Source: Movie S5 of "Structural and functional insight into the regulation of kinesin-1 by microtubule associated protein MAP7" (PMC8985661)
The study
The authors use cryo-electron microscopy and single-molecule fluorescence imaging of purified proteins, with no cells, to study how the microtubule-associated protein MAP7 binds microtubules and affects movement of the motor kinesin-1.

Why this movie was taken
It belongs to experiments in which the contact between kinesin and MAP7 was disrupted by shortening one of the two proteins, either the motor (K490, human kinesin-1 residues 1-490, lacking the MAP7-binding region) or MAP7 (lacking its kinesin-binding region). The caption does not say which pair is shown; the plain "MAP7" labels suggest K490 with full-length MAP7, but this is unsure. The bright spots are most likely fluorescently labelled kinesin; a separate microtubule channel does not appear to be shown. Three panels, left to right: no MAP7, 10 nM MAP7, 100 nM MAP7. The printed clock runs from 0 to 199 s. Scale bar 16 µm.

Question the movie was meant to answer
When kinesin and MAP7 cannot make their usual contact, does MAP7 concentration change how many motors bind and move along microtubules, and how they move?

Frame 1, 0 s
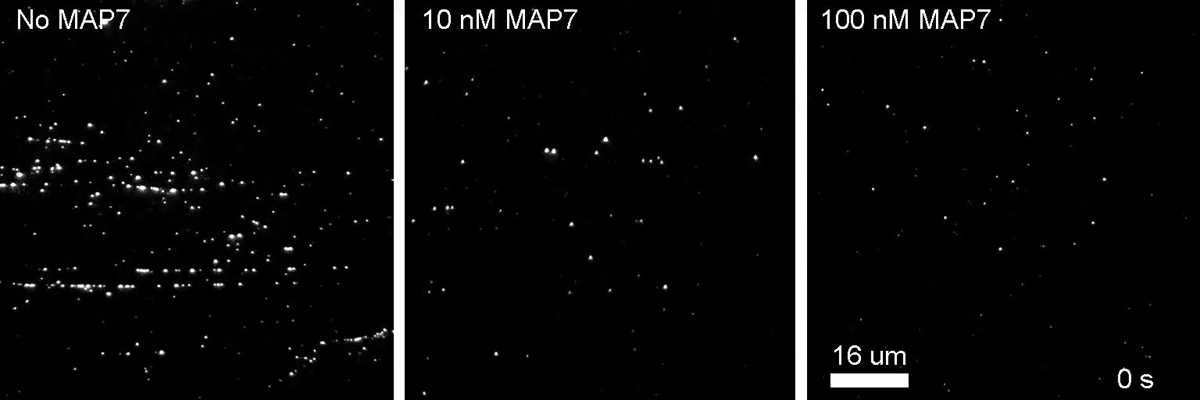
The system is a purified transport machine: kinesin-1 motors, microtubule tracks and the track-binding protein MAP7. Kinesin-1 is known to walk toward the microtubule plus end, its two heads alternating in 8 nm steps, each powered by one ATP. MAP7 lies along the tubulin lattice, where its microtubule-binding region overlaps part of the kinesin site, while another region can grip the motor's stalk and so recruit it. Here that grip has been removed, probably by using the truncated motor K490, so the experiment asks what MAP7 does when it can act mainly as an occupant of the track.

Already at 0 s, far more motors are bound without MAP7. There, spots that are most likely labelled kinesins line up in rows, tracing microtubules that are not themselves shown; the brightest spots probably hold several motors too close to resolve. At 10 nM MAP7 only scattered motors and a few short rows remain, and at 100 nM the spots are sparse, mostly dim and form no clear rows, so some may be stuck to the glass.

This pattern fits MAP7 blocking kinesin's landing sites, although fewer microtubules in those fields could also contribute. One frame cannot show which motors are walking.

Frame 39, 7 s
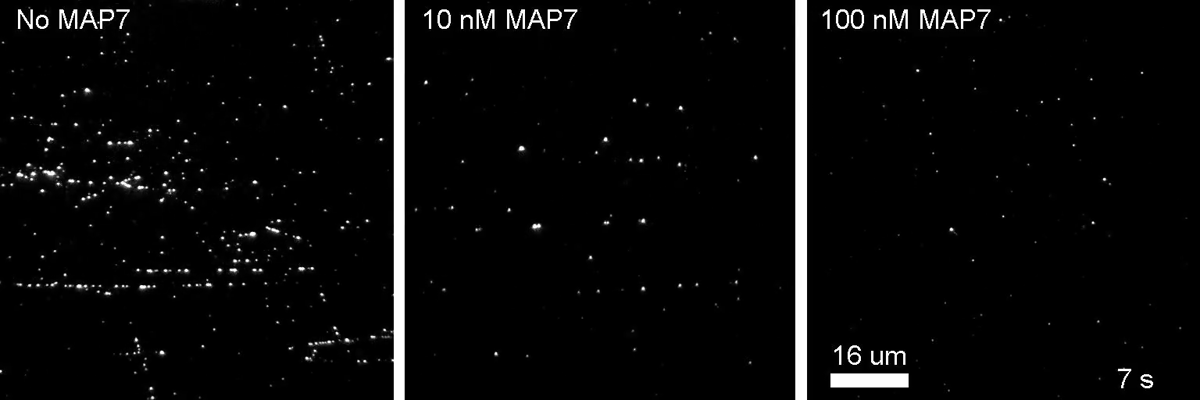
Kinesin-1 motors are now seen walking, so the motors need no grip on MAP7 to move. At 10 nM MAP7, two bright spots near the middle of the field each glide steadily along a straight line for about 6 µm in 7 s, or roughly 0.9 µm/s. That is typical for kinesin-1, as it would be if each motor took a little over 100 steps, and so used about as many ATP, per second. Other spots there never shift and are probably stuck to the glass, while a sparse lower row shows motors occupying another track.

Without MAP7, whole clusters advance along the rows while other motors fill additional tracks, including a steep line near the lower edge, so traffic stays dense. At 100 nM, most spots appear briefly or stay put, but a motor near one side of the field already walks about 2.6 µm at 0.7 µm/s between 2 and 6 s, so landing there is rare rather than abolished.

MAP7 therefore seems to limit landing more than stepping, at least at 10 nM, although a few runs cannot establish the average speed.

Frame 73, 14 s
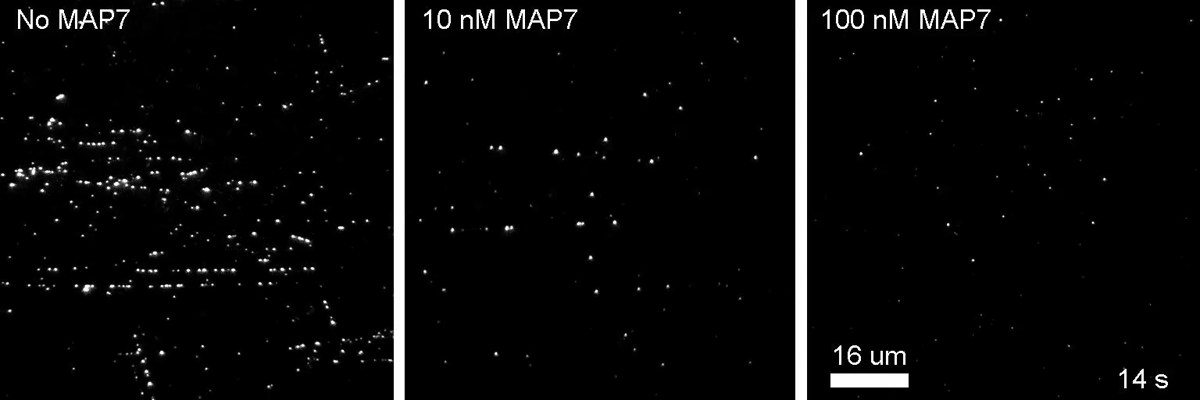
Kinesin-1 motors keep walking at much the same pace with or without 10 nM MAP7, while far fewer occupy the tracks when MAP7 is present. Without MAP7, a bright cluster near the upper edge and a short convoy below it advance about 5.5 to 6 µm in 7 s, or about 0.8 to 0.9 µm/s. The convoy roughly keeps its spacing, as expected if its motors step independently at similar rates, while other motors keep the main rows filled.

At 10 nM, several motors on one track move in the same direction at about 0.8 to 0.9 µm/s. On another, one bright spot separates into two travelling spots, supporting the idea that bright spots hold several motors. A new spot also lands there and walks on, so landing is reduced but not abolished.

At 100 nM, most long-lived spots barely shift, yet one bright motor walks about 5 µm along a gently curved path before it is lost near 12 s, at almost 0.7 µm/s. A second covers about 3 µm at 0.5 µm/s. So only one or two motors move at a time under dense MAP7, which fits MAP7 covering landing sites, and those that do move look somewhat slower.

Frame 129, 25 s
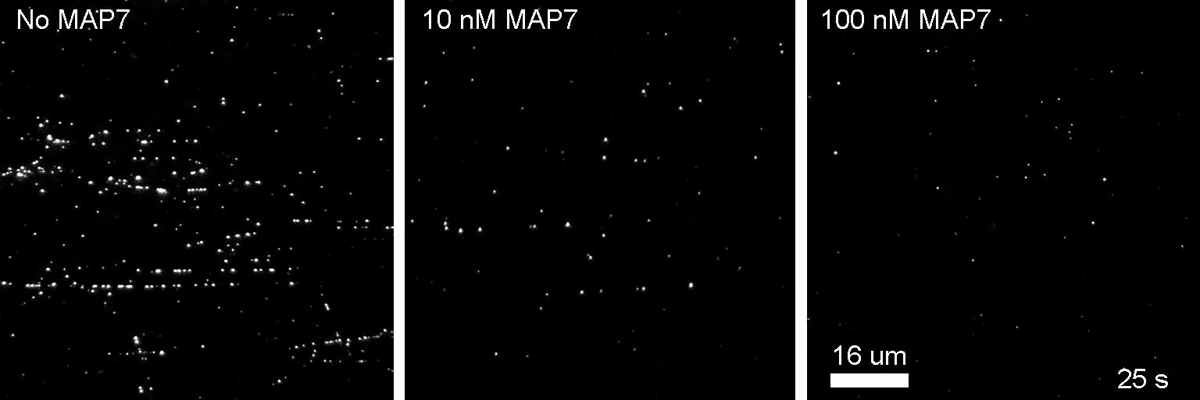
Kinesin-1 keeps landing and walking at 100 nM MAP7, but slowly and only a few motors at a time. On one track two motors follow each other at about 0.65 µm/s; on another a motor covers about 5 µm at 0.7 µm/s by 25 s; and one bright spot on a third advances about 5 µm in 11 s, or only 0.5 µm/s. All are slower than most motors in the other fields, perhaps because MAP7 obstructs the stepping heads, but the spread from motor to motor is wide.

At 10 nM, one motor covers nearly 10 µm at about 0.9 µm/s without detaching. On another track motors walk the opposite way, as expected if the two microtubules point in opposite directions. There a trailing spot catches a slower leader, and one brighter spot continues, probably two motors close together.

Without MAP7, traffic stays dense. The convoy's rear advances at about 0.8 µm/s while its front bunches up where another stream of motors meets its track, so this may be a microtubule end or crossing. Landing therefore remains MAP7's clearest target.

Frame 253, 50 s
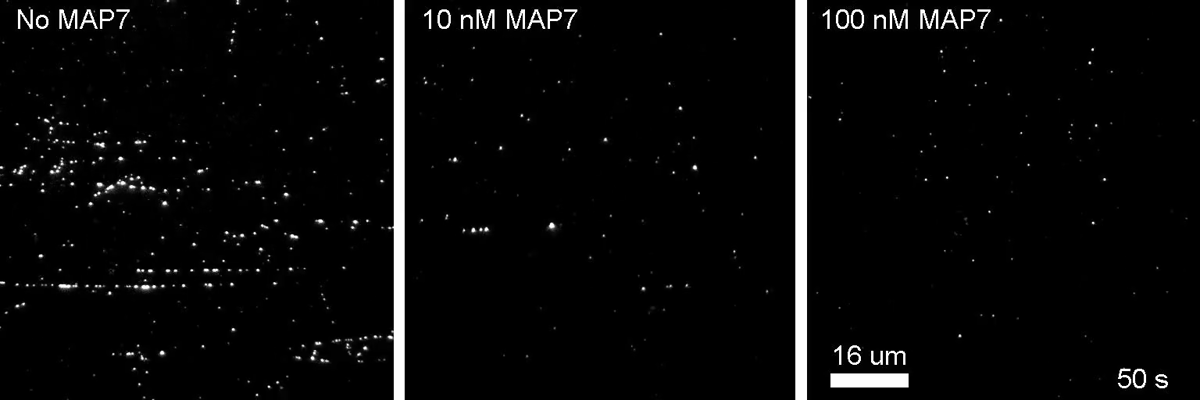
Kinesin-1 at 100 nM MAP7 walks at an uneven but mostly reduced pace. One of two motors sharing a track finishes a run of about 10 µm at 0.66 µm/s near 32 s, having kept a steady pace to the end. Another bright motor climbs a steep line for 4 to 5 µm from about 29 s at roughly 0.5 µm/s and is lost, and a separate spot that appears near there from 43 s advances about 2.5 µm and then slows. A few more dim spots are present by 50 s, perhaps brief landings, but no track fills.

At 10 nM, motors on two tracks still walk in opposite directions at about 0.8 to 0.9 µm/s. On one, a very bright spot appears by 46 s and moves on at a similar pace, probably several motors together. On the other, a motor disappears after a long run and a new one follows, so the track is refilled by turnover.

Without MAP7, motors keep the same rows crowded while individual positions change, as continual landing and exit would produce.

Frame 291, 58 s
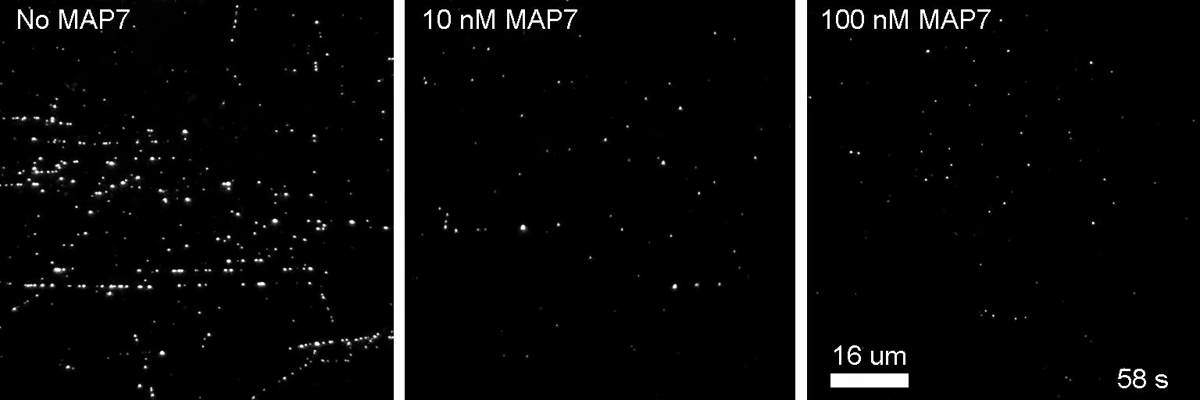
Kinesin-1 motors take a turn in their track without letting go. At 10 nM MAP7, a file of motors walks along one microtubule and its members, in order, bend onto a steep path by 58 s. Because they make the same turn, the microtubule probably curves there, although switching to a crossing one is possible. The bright group behind them covers about 6 µm in 8 s (nearly 0.8 µm/s), and motors on the oppositely directed track keep to about 0.8 µm/s, so stepping remains close to the no-MAP7 pace.

At 100 nM, landing is strongly reduced but several motors now run. The fastest covers about 6 µm at 0.8 µm/s from about 50 s, close to the other fields; two on other tracks manage 2 to 3 µm at about 0.7 µm/s, while a bright one that appeared just before 50 s moves at less than 0.4 µm/s. Dense MAP7 therefore does not slow every motor equally.

Without MAP7, the bunched motors at the convoy's front first crowd together and then disperse after about 55 s, while an upper track fills. This fits a temporary jam clearing as motors detach or move on, though track movement could contribute.

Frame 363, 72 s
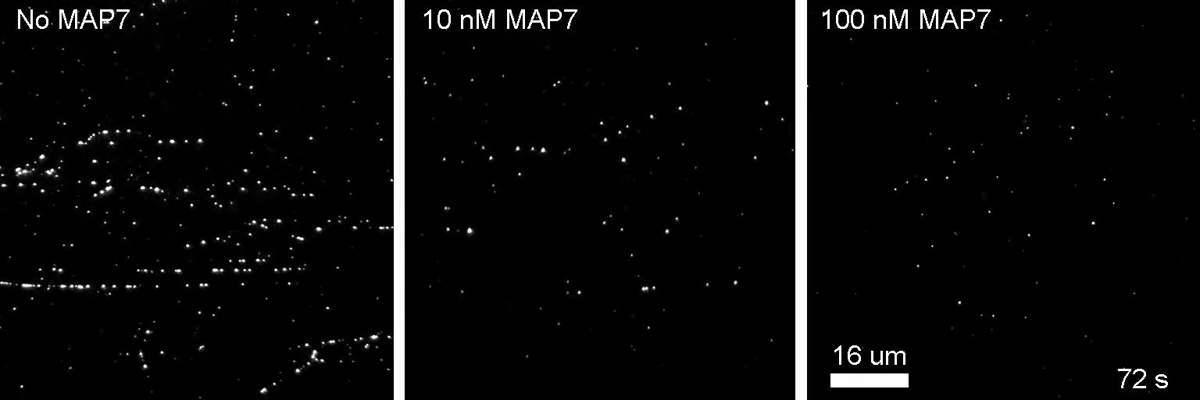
Without MAP7, kinesin-1 traffic now turns over track by track. The convoy on the uppermost crowded row walks out of the field and its track empties, while the long lower row advances the same way but is refilled from behind and stays packed. Another file moves at roughly 0.9 µm/s and by 72 s bends as its leaders follow a curve. The motors trace that arc one after another, as expected of a curved microtubule.

At 10 nM MAP7, the very bright group covers about 11 µm (0.8 µm/s), and a motor on the opposing lower track about 12 µm (0.9 µm/s), neither detaching. Motors that climb the steep path ahead of the bright group disappear at its top, and near 72 s one of them meets a motor that has arrived there from the other side, so the ends of two tracks probably lie close together.

At 100 nM, spots remain sparse, but one bright motor starts a steady run near 65 s and has gone about 4 µm at 0.6 to 0.7 µm/s. Two others advance more than 4 µm at 0.35 to 0.5 µm/s. Runs at dense MAP7 are few and mostly slower than elsewhere.

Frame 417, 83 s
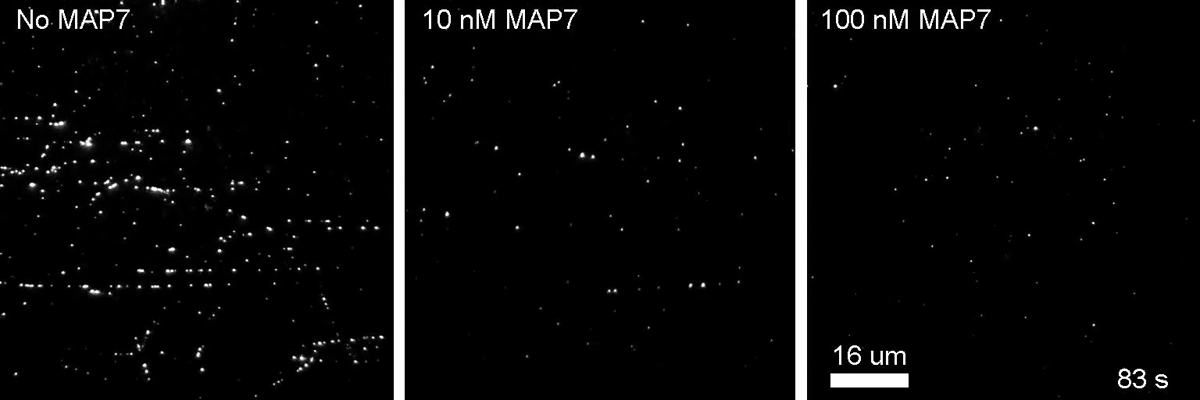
Kinesin-1 continues its clearest steady run at 100 nM MAP7: the bright spot that set off near 65 s walks almost straight for about another 8 µm in 11 s, still at 0.7 µm/s. Under dense MAP7 a motor can therefore stay attached for well over 10 µm, at a pace a little below that of most motors in the other fields. A second motor covers 3.6 µm at 0.75 µm/s before it is lost by 80 s, while another, seen from about 77 s, advances at only 0.4 µm/s, so speed varies from motor to motor.

At 10 nM, the very bright group turns onto the steep path after about 78 s without detaching, much as the earlier file did, which favours a bend in the track. The pairs on the opposing lower track keep to 0.7 to 0.9 µm/s.

Without MAP7, the long lower row thins as its dense section walks out of the field, so refilling is uneven. On the short row above it, motors keep advancing but are lost at the same fixed point, probably the microtubule's plus end, where the track runs out.

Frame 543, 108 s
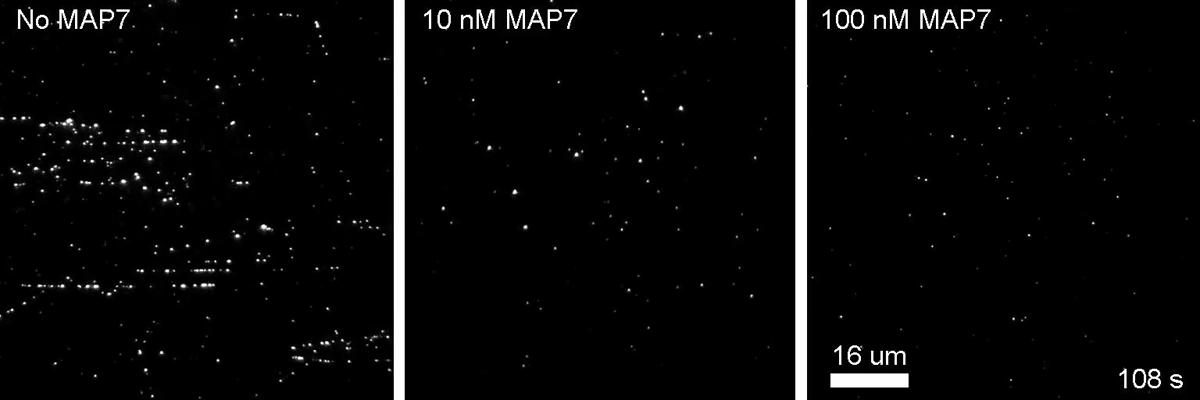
Kinesin-1 keeps a near-normal pace at 10 nM MAP7 even as its tracks thin. One bright spot, probably several motors, walks about 19 µm in 25 s (0.77 µm/s), and a dimmer one follows the same line at about 0.9 µm/s. On the lower track the quick motors run off the end and few replace them. One that stays slows from about 0.6 to 0.4 µm/s after 107 s, so by 108 s the track carries only a few well-spaced motors, as expected if MAP7 makes new landings rare.

Without MAP7, motors travel both ways, so the microtubules probably have opposite polarities. A file of about six motors walks at roughly 0.9 µm/s up a sloping track and is lost at a fixed point, while the two long lower rows advance in the other direction and stay packed. A bright cluster near that point from about 105 s is already moving, along a neighbouring track. Another cluster brightens at a nearly fixed position, peaks near 100 s and then fades, probably a queue at a microtubule end or crossing.

At 100 nM, motors still run singly: two cover about 6 µm at 0.7 µm/s on separate tracks, and others manage 2 to 3 µm. A few creep at 0.2 to 0.4 µm/s and a persistent pair barely shifts.

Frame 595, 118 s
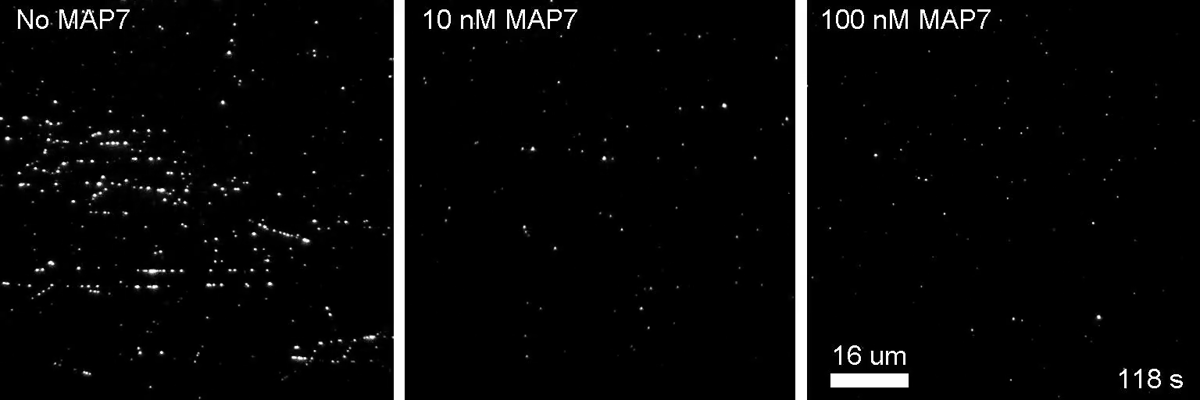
Kinesin-1 keeps nearly the same stepping pace with or without 10 nM MAP7, while MAP7 continues to hold down the number of motors on the tracks. At 10 nM, the bright spot on the upper track walks about 8 to 9 µm in 10 s (0.9 µm/s). On another track two spots go the opposite way at 0.8 to 0.9 µm/s.

Without MAP7, a compact convoy covers 9 to 10 µm with little change in spacing. On one long lower row, motors merge into a bright group that keeps moving at about 0.9 µm/s, probably because faster motors close up behind slower ones without stopping. The bright cluster seen at 108 s walks on for about 9 µm with a file strung out behind it, so several motors can follow one track closely without jamming.

At 100 nM, short runs recur. Two motors on separate tracks each cover about 2.5 µm at 0.7 µm/s between 109 and 113 s and are then lost, while a dim one on another track creeps along at nearly 0.5 µm/s. A bright motor has just set off by 118 s. Dense MAP7 thus leaves landing rare and most runs short.

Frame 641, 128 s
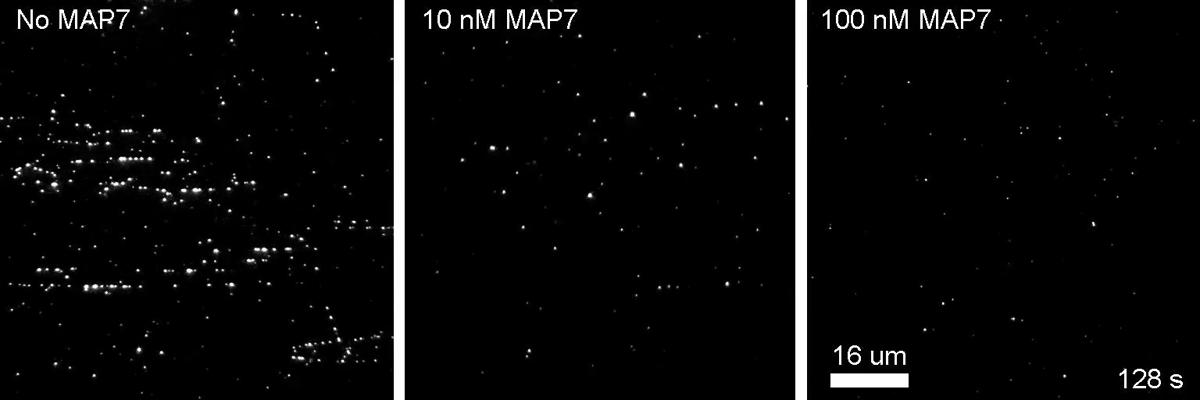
Kinesin-1 motors reach the end of their track and leave it. Without MAP7, the bright group on the upper of the two long lower rows walks up to one fixed point at about 121 s, dims there within a couple of seconds, and the motors behind it go the same way by 128 s. Nothing passes that point, strengthening the earlier idea that the plus end lies there and that motors wait only briefly before detaching. On the row below, motors carry on at about 0.9 µm/s and bunch into a longer file.

At 10 nM MAP7, the file on the upper track covers 7 to 8 µm in 10 s, and a motor going the opposite way keeps to about 0.9 µm/s. On the lower track a newly landed motor walks about 6 µm at 0.9 µm/s, while an older one ahead of it creeps at under 0.3 µm/s, so landing is sparse but recurs and motors differ in speed.

At 100 nM, one of the two bright spots seen at 118 s advances about 2 µm at 0.5 µm/s before it is lost. Two other motors make clear runs of about 5 µm and over 3 µm at 0.7 µm/s, so some landings there are productive.

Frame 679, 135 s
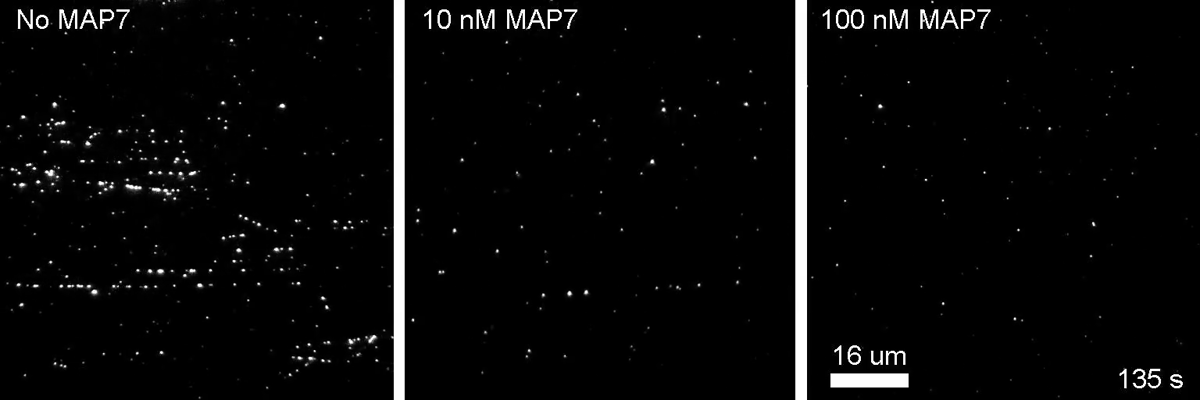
Kinesin-1 motors on neighbouring tracks walk in opposite directions at a shared pace, so the microtubules in this bundle-like region are probably of mixed polarity. Without MAP7, the two long lower rows advance about 6 to 6.5 µm in 7 s (0.8 to 0.9 µm/s) with their spacing largely kept, while a bright spot emerges just beneath the lowest row from about 132 s and goes the other way. In the crowded upper region, a trio walks about 7 µm and its members peel in turn onto a curved path toward the next row, so they probably meet a bend or a crossing microtubule.

At 10 nM MAP7, motors on the upper tracks keep to 0.8 to 0.9 µm/s in both directions. Bright motors newly occupy a lower track and walk at roughly 0.9 µm/s, so landing remains rare but productive.

At 100 nM, a bright motor lands near 131 s and advances 2.7 µm at nearly 0.7 µm/s along the same line the dim, creeping motor had followed. That creeper was lost about when the new one appeared. Two motors on one track at such different speeds suggest that the creeping is a property of the motor more than of local MAP7. Another covers 2.8 µm at 0.5 µm/s.

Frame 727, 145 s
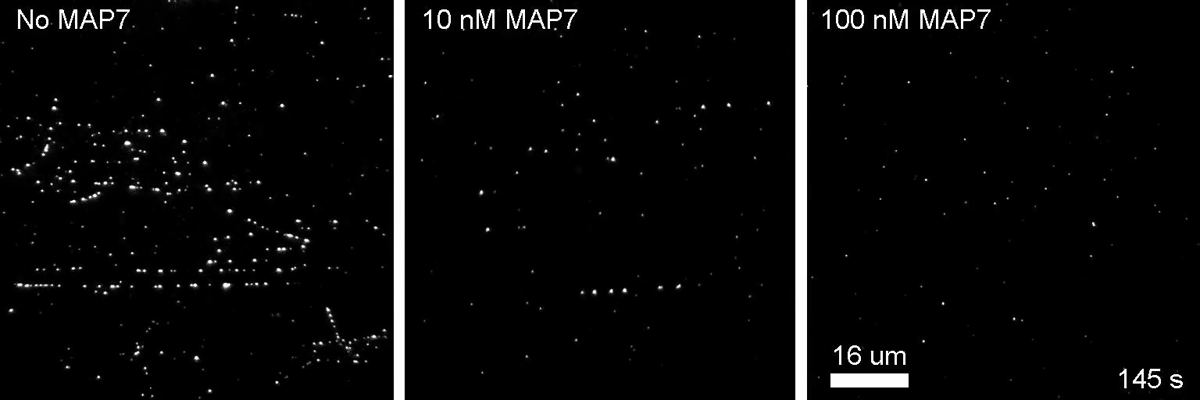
Kinesin-1 keeps its pace with or without 10 nM MAP7, and ends of tracks again act as exits. Without MAP7, a bright spot on the lowest long row walks about 8 µm in 10 s (0.8 µm/s). On the row above, a bright group reaches a fixed stopping point near 140 s and dims there by 142 s, probably detaching at the same plus end inferred earlier.

Elsewhere in that field, a sloping file builds up within about 4 s from 138 s, its motors appearing one after another at different places along the line and walking on at about 0.7 µm/s. Such a burst could be a microtubule settling within reach of the surface, or simply a run of landings. The steep file near 144 s is a compact bright group that walked in along a row and rounded a bend, so its track was already in use.

At 10 nM, motors on the lower track keep their spacing at roughly 0.8 to 0.9 µm/s and gain company behind, while another track carries motors the opposite way at a similar pace. At 100 nM, the bright motor that landed near 131 s completes a run of about 4.5 µm at 0.7 µm/s and vanishes by 138 s where the earlier creeping motor was also lost, probably that track's end. No new sustained run begins, so landing stays scarce.

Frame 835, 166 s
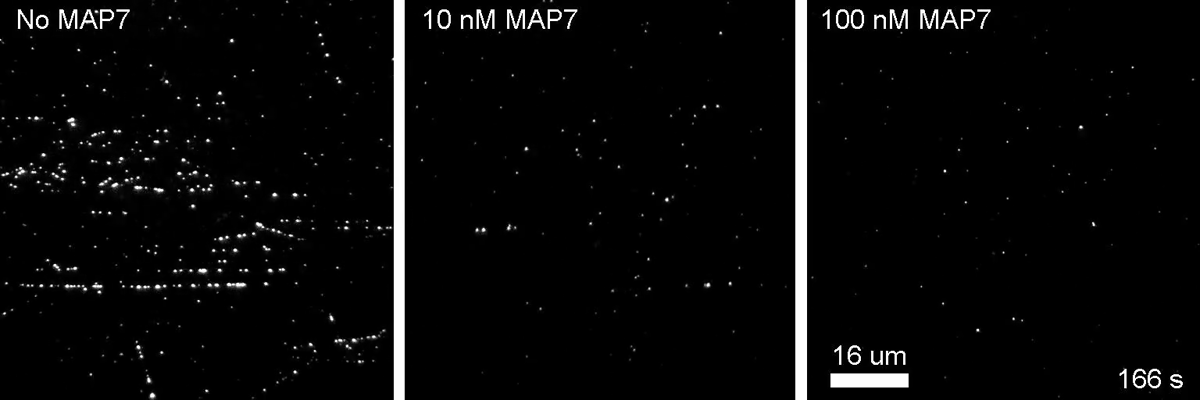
Kinesin-1 keeps a pace of about 0.8 to 0.9 µm/s with or without 10 nM MAP7, and MAP7's effect still shows mainly in how few motors share a track. Without MAP7, a bright group on the lowest long row walks roughly 13 µm without stopping, and its row stays packed. In the crowded upper region, a dense file rounds a bend from about 159 s, its motors following the same arc, then thins by 166 s; the microtubule probably curves there. A rising file also appears by 163 s and walks toward a descending one, so two tracks probably meet or cross.

At 10 nM, the file on the lower track moves on but shrinks from about six motors to two or three bright ones, with little refilling behind. By 152 s another track carries motors the opposite way, some at about 0.8 to 0.9 µm/s, so landings are scarce and uneven rather than absent.

At 100 nM, one motor walks 5.5 µm at 0.65 µm/s between 156 and 165 s, and three others each manage 2 to 3 µm at 0.5 to 0.65 µm/s. A dim one takes the whole interval to cover 9 µm and stops where earlier motors on that line were lost. Motors do walk under dense MAP7, a few at a time and mostly slower.

